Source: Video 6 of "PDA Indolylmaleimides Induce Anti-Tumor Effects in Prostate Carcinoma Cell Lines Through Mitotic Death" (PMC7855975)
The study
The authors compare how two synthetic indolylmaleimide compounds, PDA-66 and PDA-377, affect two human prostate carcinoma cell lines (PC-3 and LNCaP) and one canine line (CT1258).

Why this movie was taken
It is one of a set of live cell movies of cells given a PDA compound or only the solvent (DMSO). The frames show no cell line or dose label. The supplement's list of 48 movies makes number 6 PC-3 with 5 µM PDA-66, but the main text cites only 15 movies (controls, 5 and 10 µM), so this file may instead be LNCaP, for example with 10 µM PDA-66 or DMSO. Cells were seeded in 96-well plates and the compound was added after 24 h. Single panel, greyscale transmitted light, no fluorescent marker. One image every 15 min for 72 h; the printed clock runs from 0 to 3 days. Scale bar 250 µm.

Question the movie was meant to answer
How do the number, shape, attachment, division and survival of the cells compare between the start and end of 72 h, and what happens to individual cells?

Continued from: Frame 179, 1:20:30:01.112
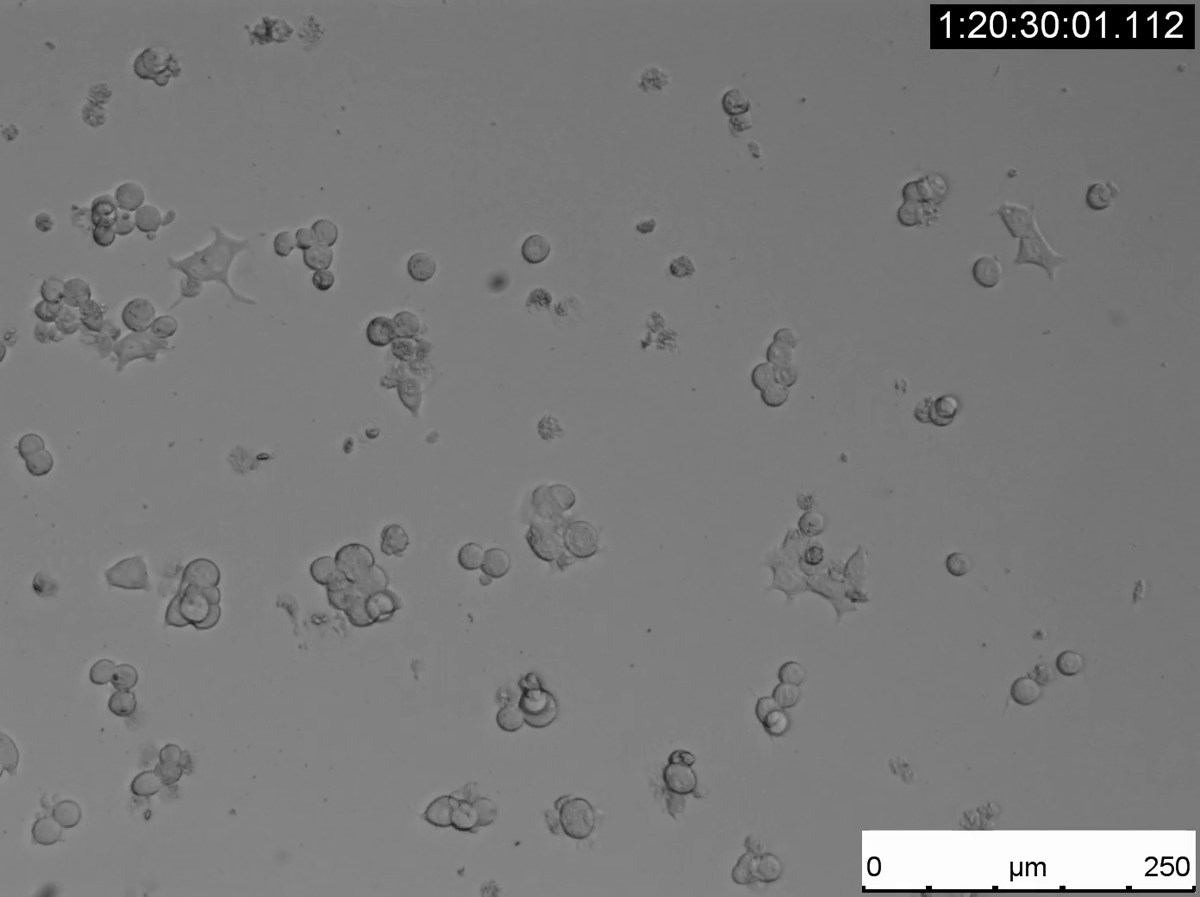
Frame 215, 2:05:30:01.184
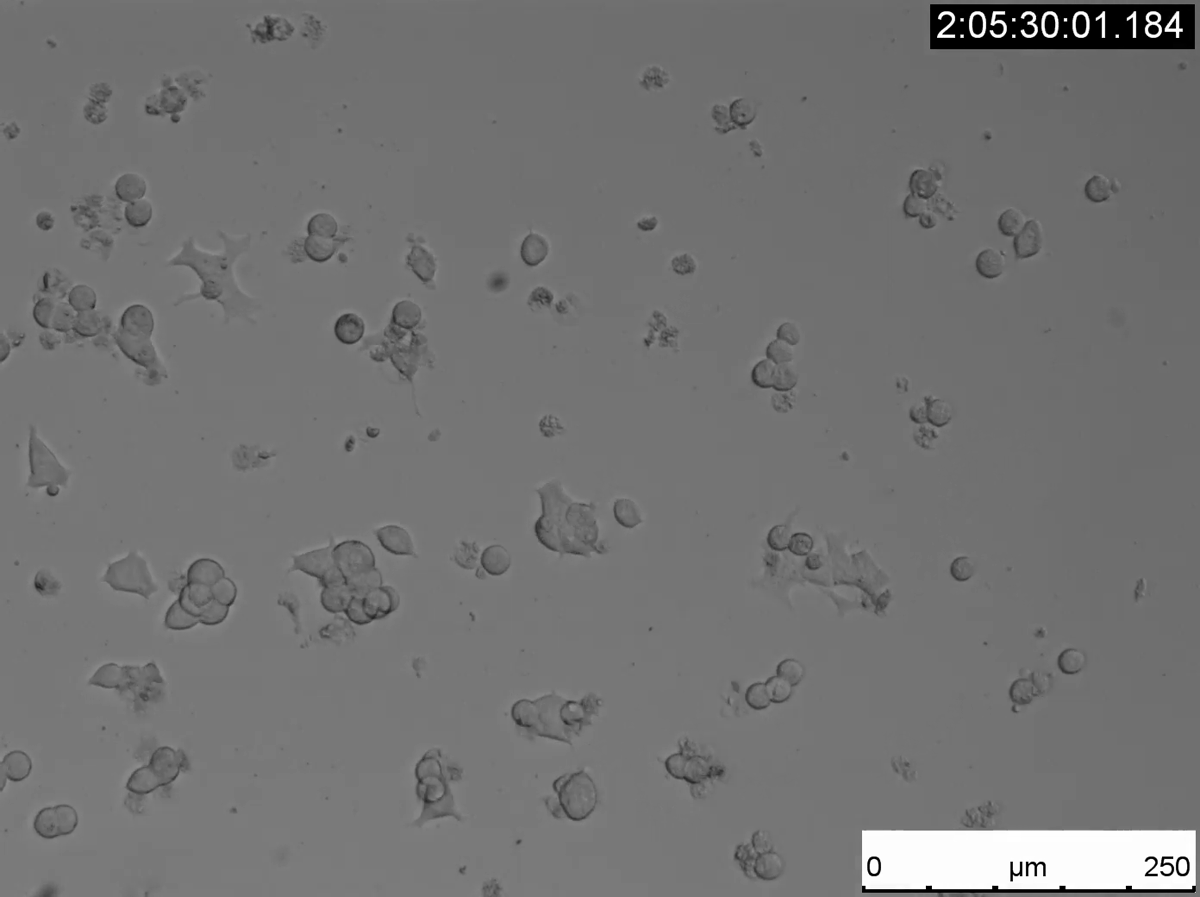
Some long-rounded cells are now returning to the plate through a blebbing phase, without visible division. Below the centre, a large sphere in what had been a cluster of several cells becomes lumpy at about 51 h, yet by 52.5 h a broad, thin cell or small sheet lies there, beside a round neighbour and debris. Such fast recovery fits mitotic slippage, where a cell leaves arrest undivided and rebuilds adhesions; reattachment of non-mitotic or merged cells is also possible.

At the left, two cells that were separate at the start and have touched since about 12 h lose their shared border. One blebs at 47 h, a single outline forms by 48 h, and it spreads as one triangular body by 53.5 h. This cannot be lobing of a single cell, so fusion or very tight compaction is likelier. The rough sphere beside the left-centre cluster smooths and grows pointed ends, so its granular look at 44.5 h did not mean death.

Elsewhere, death is abrupt: one of a central pair darkens at 49 h and is granular by 50.5 h, probably apoptosis, while its neighbour stays smooth. The central cluster contracts, releases one cell, then re-flattens, while the anchored upper-right pair rounds up beside a third cell that has been a smooth sphere since about 45 h.

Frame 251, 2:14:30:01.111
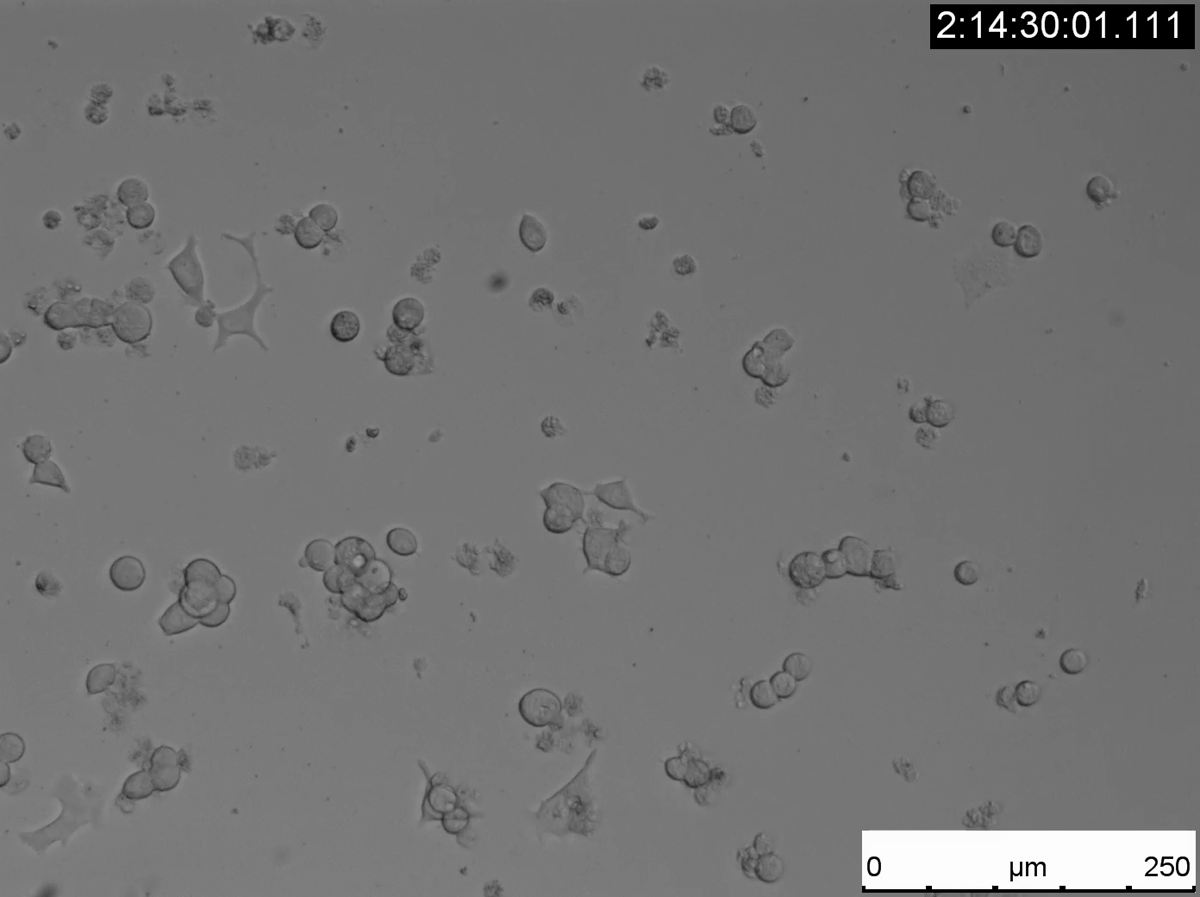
Rounded cells are still returning to the plate without dividing. The cleanest case is an isolated upper-right cell: rounded for about 10 h, it starts to spread within 15 min at 54.75 h and is a very thin, broad single cell by 56 h. Mitotic slippage fits, but it could be an interphase cell regaining grip. The big sphere near the bottom centre also flattens by 58 h and extends long processes by 61 h, but it formed when two spheres merged at 21.5 h, so its size need not reflect arrest. At lower left, two cells separate at the start lose their border at about 54.5 h and spread as one thin sheet. The triangular body on the left shows that such merging can reverse: it is two cells again by 57 h.

Recovery is not secure. The angular cell at left rounds up at 56.5 h and blebs. It now measures about 32 µm, against 25 µm as a sphere at the start, roughly double the volume, so it has grown without dividing. The smooth survivor of the central pair blebs at 56.5 h, smooths by 58 h, then is granular debris by 62.5 h. A small spindle cell in the upper centre also fragments.

Below the centre, the small round neighbour of the large cell disappears into its outline at about 60 h, through entosis or overlap. The star-shaped group at upper left resolves into two anchored bodies without rounding, probably overlapping cells separating. The right-hand sheet contracts into a rounded chain.

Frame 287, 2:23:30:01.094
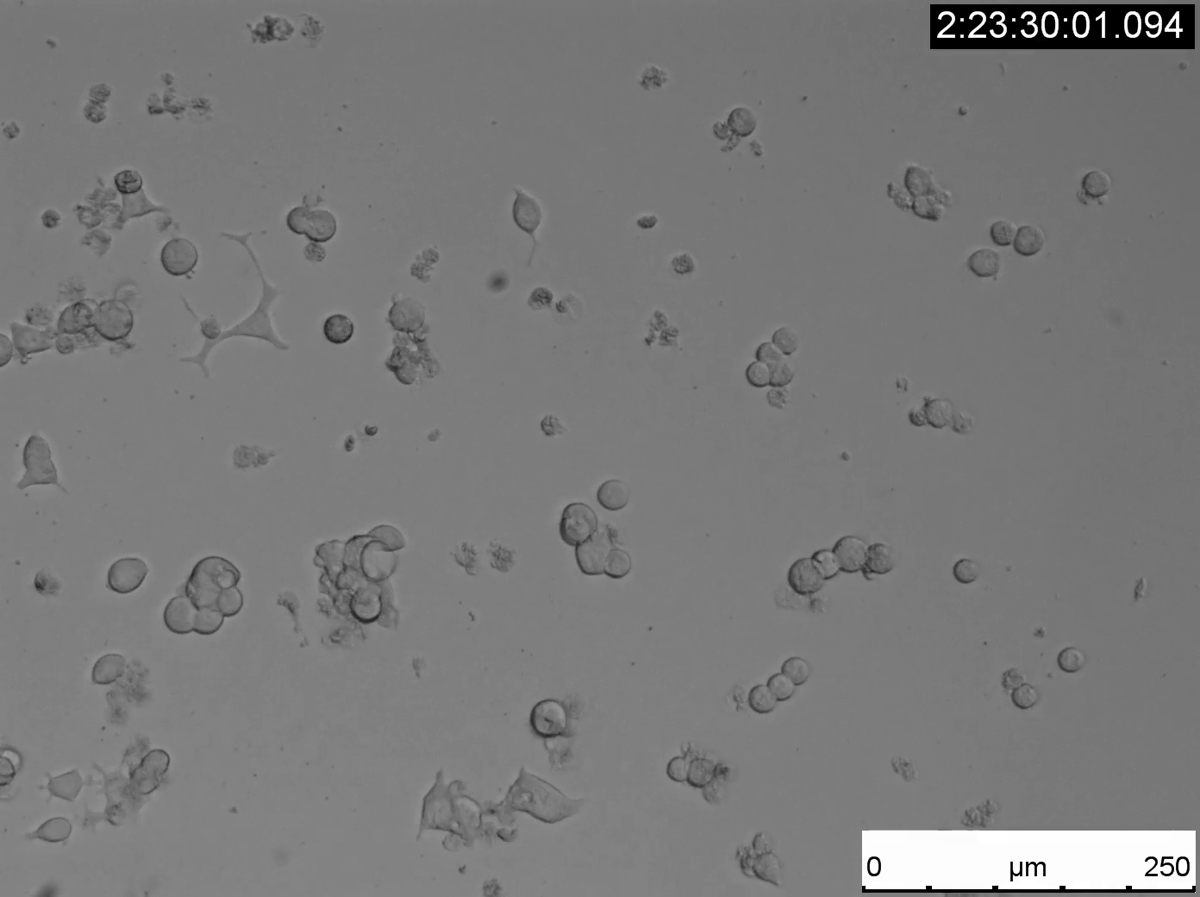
After nearly three days, cells still cycle between grip and contraction, but the population has not expanded and debris has accumulated. The enlarged solitary sphere at left, round since 56.5 h, constricts into about three lobes at 63 h, is one oval by 63.5 h, spreads into an angular cell by 65.5 h and is nearly round by 68.5 h. Six hours of rounding, brief lobing and undivided re-spreading would suit an aborted multipolar cleavage followed by slippage, though cortical blebbing looks the same without DNA. The anchored upper-left cell and the one released from the central cluster also round up, while cells at bottom centre stay spread.

The lower-left sheet separates into two small anchored cells from about 67.5 h, without rounding. This matches the two cells that met there early on, so they had shared an outline rather than divided.

In the grape-like cluster left of centre, clear round compartments enlarge, the largest growing from about 12 µm at 63 h to over 25 µm, squeezing neighbouring cytoplasm into crescents. A merged pair at upper left also holds a clear vacuole at 66–68 h that vanishes as it flattens. Fluid vacuolation could explain both; so could entosis, which mitotic arrest promotes in other epithelial cells (PMC5505699). Cells on the cluster's left side bleb from about 70 h, with their fate open.

No clear division in the sampled frames fits growth arrest, but without a control its cause remains open.

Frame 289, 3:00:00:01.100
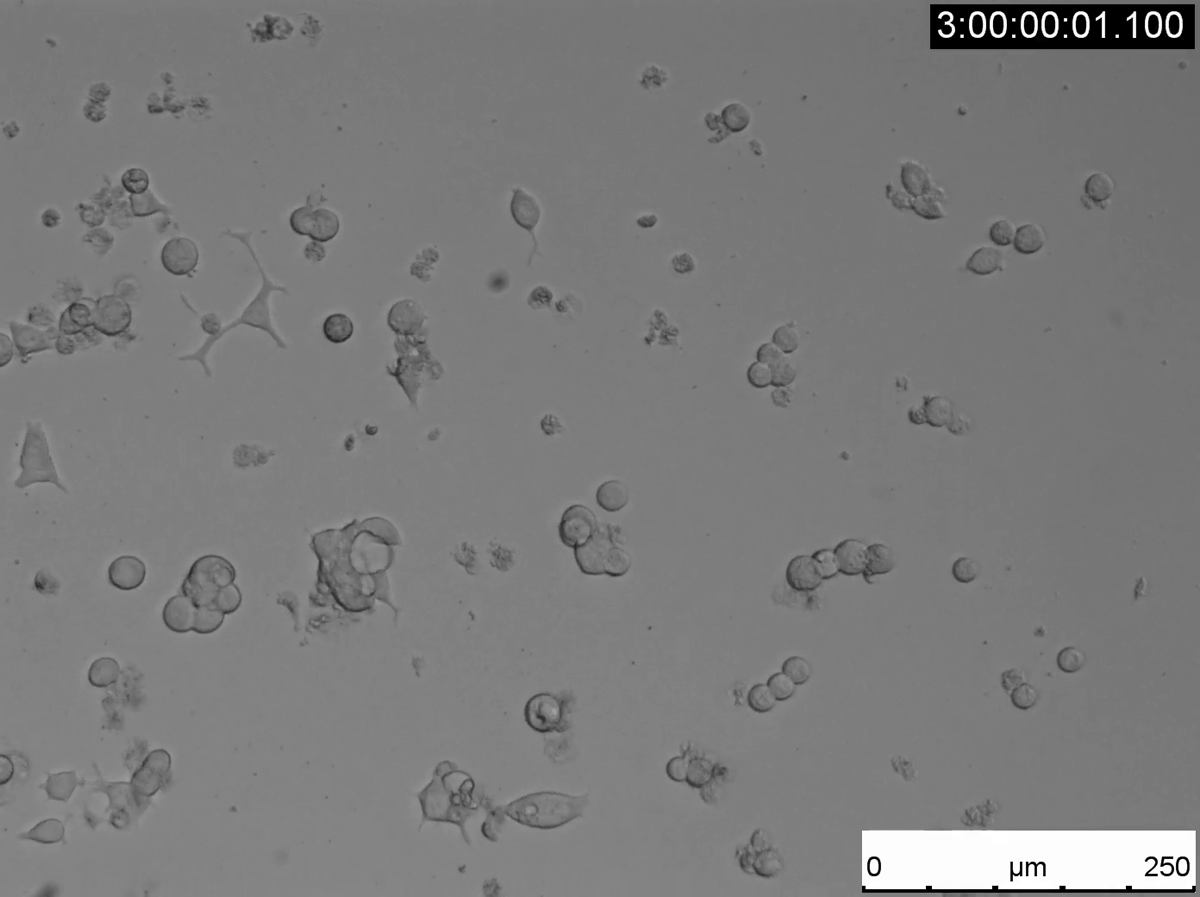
The cells end the movie still switching between contraction and spreading, and they can do so within minutes. In the vacuolated cluster left of centre, the blebbing left side smooths and flattens to a pointed edge by 72 h, so blebbing there gave way to renewed actin protrusion and adhesion rather than death. The large clear compartment persists while the lower one shrinks to a small oval, suggesting fluid-filled vacuoles that can empty, although entosis or a shift in focus remains possible.

Nearby, the two left-hand cells that have merged and separated before become one outline again after the upper one blebs at 71 h, and lengthen as a single tall body. A cell amid upper-left debris keeps a pointed edge beside a dark, compact neighbour, while two enlarged cells on the left are round.

Over 72 h, the population gained debris and vacuolated cells but no confirmed divisions, and many survivors stayed round or only transiently attached. At least one survivor roughly doubled in volume without dividing. That fits failed proliferation with weak adhesion, possibly from microtubule or mitotic disturbance, but this movie alone cannot identify the treatment.

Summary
These prostate carcinoma cells behave as a balance between grip on the plate, contraction and cell-cell cohesion. Integrin adhesion and actin protrusion normally spread such cells, while actomyosin tension and cadherin junctions round and cluster them; none of these molecules is visible here. At 0 h most cells are round, alone or in clusters, and few are anchored. Many spread by 9 h, but sheets contract by 18-27 h and others flatten by 31-35.5 h, so attachment keeps reversing to the end. Touching cells repeatedly merge into one outline and often separate again, so a change in the number of outlines is not by itself division or fusion.

Death is staggered. One cell fades like a lysing ghost from 3 h, an anchored spindle cell fragments by 30.5 h, and rounded cells collapse at about 35.5, 41.5, 50.5 and 62.5 h; the 41.5 h death follows about 22 h of rounding. Other rounded cells survive and re-spread undivided (20-22.5, 42-44.5, 54.75-56 and 63-65.5 h), either by leaving mitotic arrest or simply by reattaching. By 72 h the field holds debris, persistent spheres, vacuolated clusters and a few elongated cells, with no confirmed division.

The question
The movie answers partly. Intact cells fall from roughly 150 to roughly 70 by eye, although overlap prevents exact counts and cells may drift out. Cells and debris together cover about 9% of the field at the start and 11% at the end. In companion movie 4, where similar cells look like an untreated LNCaP control, cover rises from 16% to 95%; in movie 5 it rises from 12% to 19%. Untreated LNCaP cells double in about 36 h (PMC4223027). The likeliest reading is LNCaP given 10 µM PDA-66, but no frame carries a label. Attachment stays poor, and individual cells stay round, cycle in shape, or die by collapse or swelling. Division-like events, such as an upper-right body becoming two unequal spheres at 11-12 h with the smaller soon dying, are ambiguous. PDA-66 depolymerises tubulin in other work (PMC5085236), so mitotic failure is plausible, but microtubules and DNA are not visible here.

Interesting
1. Isolated round cells re-spread without dividing. The left sphere is about 25 µm wide at 0 h and about 32 µm at 57-62 h, roughly double the volume; it shows brief lobes at 63 h and spreads as one cell. This could be growth with slippage into polyploidy, or reattachment of a growing interphase cell. Confidence: undivided re-spreading and growth high, slippage moderate to low. Test: H2B and tubulin reporters, cyclin B1 and DNA content.

2. Clear round compartments enlarge in the cluster left of centre from about 62 h, and one persists at 72 h; below the centre a small neighbour vanishes into a large cell at about 60 h, which then holds an inner body. They could be fluid vacuoles, entosis (promoted by mitotic arrest elsewhere, PMC5505699) or overlap. Confidence: compartments high, mechanism low. Test: confocal imaging of two-colour mixed cells, dextran uptake, LAMP1, and ROCK or PIKfyve inhibitors.

3. Similar-looking spheres meet different fates: one at far right looks round in every sampled frame, whereas others die or spread. Competing slippage and death pathways produce such variety among arrested cells elsewhere (PMC3006339); adhesion differences could too. Confidence: divergence high, cause low. Test: track single cells with cell-cycle and caspase reporters on fibronectin versus plain plastic, with DMSO controls.

